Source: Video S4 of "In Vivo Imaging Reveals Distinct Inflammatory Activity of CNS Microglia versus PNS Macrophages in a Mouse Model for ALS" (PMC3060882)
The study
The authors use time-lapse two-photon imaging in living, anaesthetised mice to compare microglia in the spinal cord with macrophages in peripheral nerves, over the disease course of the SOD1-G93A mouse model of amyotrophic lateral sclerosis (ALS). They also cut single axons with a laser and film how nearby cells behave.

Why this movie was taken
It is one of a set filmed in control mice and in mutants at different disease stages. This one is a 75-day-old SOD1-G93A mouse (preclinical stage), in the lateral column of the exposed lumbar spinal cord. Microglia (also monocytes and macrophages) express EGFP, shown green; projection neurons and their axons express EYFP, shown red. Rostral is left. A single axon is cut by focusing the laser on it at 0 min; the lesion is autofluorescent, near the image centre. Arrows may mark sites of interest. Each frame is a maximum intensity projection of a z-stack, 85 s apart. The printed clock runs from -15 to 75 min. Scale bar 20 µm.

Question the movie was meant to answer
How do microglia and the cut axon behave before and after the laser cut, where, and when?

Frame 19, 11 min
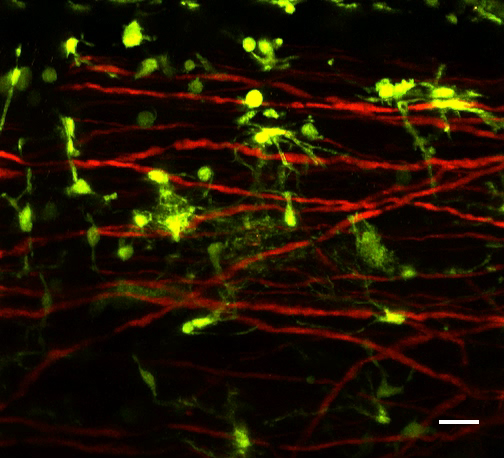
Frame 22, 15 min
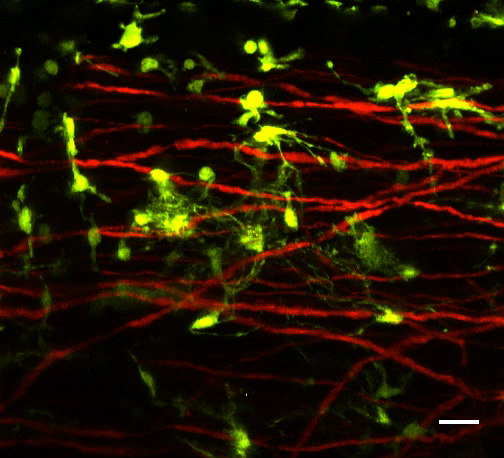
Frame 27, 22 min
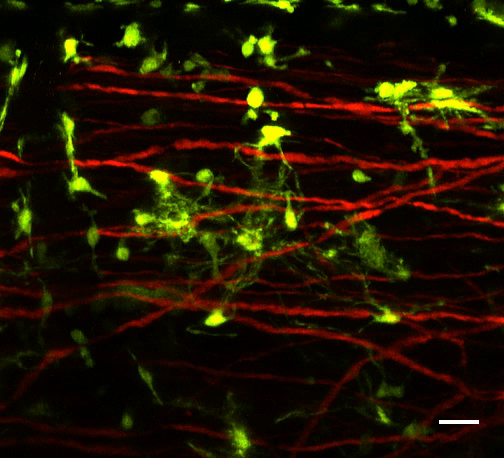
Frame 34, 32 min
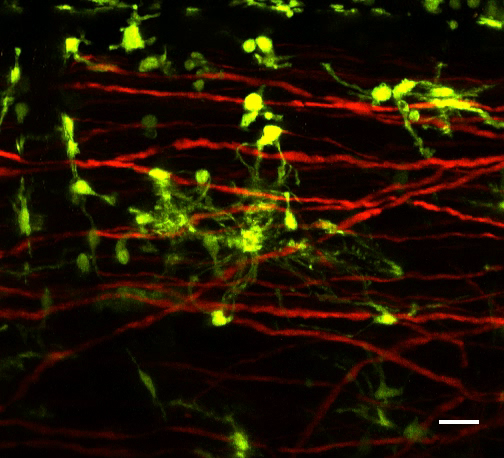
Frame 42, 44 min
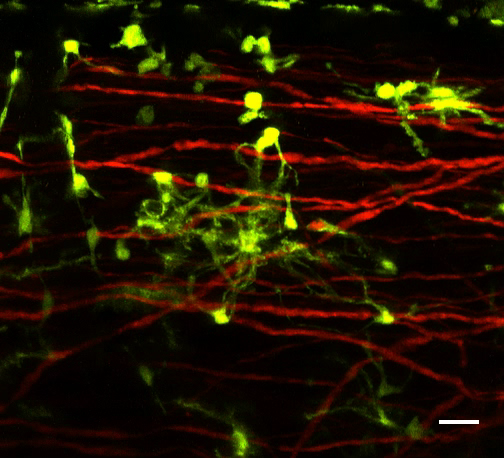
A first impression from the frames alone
A microglial process arrives before the axon swells, at the place where the bulb later forms. Seen: a caudal EGFP process reaches this place by about 15 min and creeps along the axon. EYFP just ahead of it rises from about 18 min, and a blunt swelling grows there while the thread toward the lesion fades. Established: cut axons form bulbs through calcium entry and cytoskeletal failure. Inference: microglial contact could set where the stump separates, or it could detect an invisible early membrane change. The swelling sits about 30 µm from the cut rather than at it, which makes its position worth explaining.

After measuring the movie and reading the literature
Microglial process nears cut axon before it swells
In one laser-cut mouse spinal axon, a microglial process came within a few micrometres of a spot shortly before the axon swelled there and was engulfed, but most nearby axon had microglia equally close and one control axon swelled without it, so there is no sign that the contact chose the place.

Whether microglial contact places the bulb cannot be tested here: there is one bulb in this movie, no depth, no calcium signal and no microglia-free axon of the same tract.

What is seen is the sequence described. EGFP is faint at the crossing with the oblique axon from 8-9 min and distinct by 14-15 min, and its tip creeps towards the lesion. It lies 3.5 µm from the future bulb at 15 min and 1.5 µm at 18 min. EYFP first rises locally at 18 min, ahead of the tip, and across the bulb footprint at 23.6 min; the thread to the lesion then fades. Two details complicate "contact first": the axon bows 1-2 µm at 9-16 min, before the tip reaches that segment, and wrapping beyond a fifth of the surround comes only at 30.7 min.

Nearness is weak evidence. Of 400 sampled points on axons 20-45 µm from the lesion, 73-75% had EGFP within 9 µm and 53-59% within 5 µm at 14-17 min. A process would often be near wherever a bulb formed.

Comparison bulbs are mixed. Three others, with near edges 26-51 µm from the cut, show that a remote bulb is common. In the S7 control (1 of 3) it formed with microglial signal mostly at least 12 µm away, apart from brief closer approaches. In S8 (2 of 3) faint signal covered up to 24% and 37% of the near surround beforehand at half threshold, largely gone from the caudal site by onset. I first counted these as microglia-free; the sensitive measure does not allow that. S8 caudal onset also falls on a focus jump, and S7 has jumps shortly before onset. All three are dorsal column and none is engulfed.

The likeliest account (0.65, inferred) is ordinary acute axonal degeneration, with lesion-bound processes nearby by chance and one then engulfing the swelling. Contact setting the site gets 0.12; attraction by an early axon signal remains open. The nearest independent work opened shows microglia drawn to, wrapping and pinching off already swollen axons in slices (PMC4916329).

The source caption already names the engulfed bulb-like swelling about 30 µm from the injury. Figs 2 and 3 show only 3- and 60-min stills and response plots, without this movie's bulb. Only the relative timing in one axon is left as new.

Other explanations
Probabilities overlap.
1. Microglial contact sets where the stump separates: 0.12. For: process nearby 3 min before local EYFP rise; faint EGFP first in 2 of 3 other bulbs. Against: S7, 1 of 3, with little or no nearby EGFP; high base rate of nearness; bowing first. Needs ablation; not run.
2. Process drawn by an early invisible axon signal (ATP, leak): 0.3 as a component. For: bowing at 9-16 min; slice microglia are drawn to swollen axons (PMC4916329). Against: no calcium or ATP readout; the process also heads for the lesion.
3. Mechanical pull or pinch by the process: 0.08. For: bowing as it nears. Against: begins with the tip 5 µm or more away in projection. Untested.
4. Apparent contact only (projection or focus): 0.3. For: no depth, oblique axon overlies the tip, focus jump at frame 21. Against: EGFP already at 8-9 min; no large jump in frames 22-32.
5. EGFP bleed-through: below 0.05; red core and green cup are distinct from frame 38.

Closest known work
Nearest opened: PMC3060882 (source): same bulb, distance and engulfment. What is left: only the timing of process arrival against swelling, n = 1.
PMC4916329 (opened, passages): slice; swollen axons attract, and are wrapped and pinched off by, microglial processes. Differs: overactivity not a cut, swelling first.
PMC3428282 (opened, passages): same lesion; methylene blue cuts the microglial response to about 12% of control; no bulb position in the passages returned.
PMC4437044 (opened, passages): in vivo dieback and calcium; no process-bulb timing in passages read.
PMC7677840 (opened, passages): cortical axon injury; only reference-list hits returned.
PMC11326398, PMC4595283, PMC6158363 (not opened, search text only): microglial processes converge on injured axons or swellings in fixed tissue.

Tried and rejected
My first reading, that all 3 comparison bulbs formed without microglia: rejected, since at half threshold both S8 bulbs had faint EGFP close by beforehand; only S7 (1 of 3) remains a fair counterexample. Bleed-through as the swelling: rejected. Drift: under 1.5 px in S4, 1.6 px in S8, 0.8 px in S7. Frame-21 focus jump as sole source of the process: rejected, dim EGFP at frames 17-20. S4 rostral stump as internal control: hidden by microglia. S2, S3, S5: no isolated bulb scorable by eye. S1 not opened (five-movie limit).

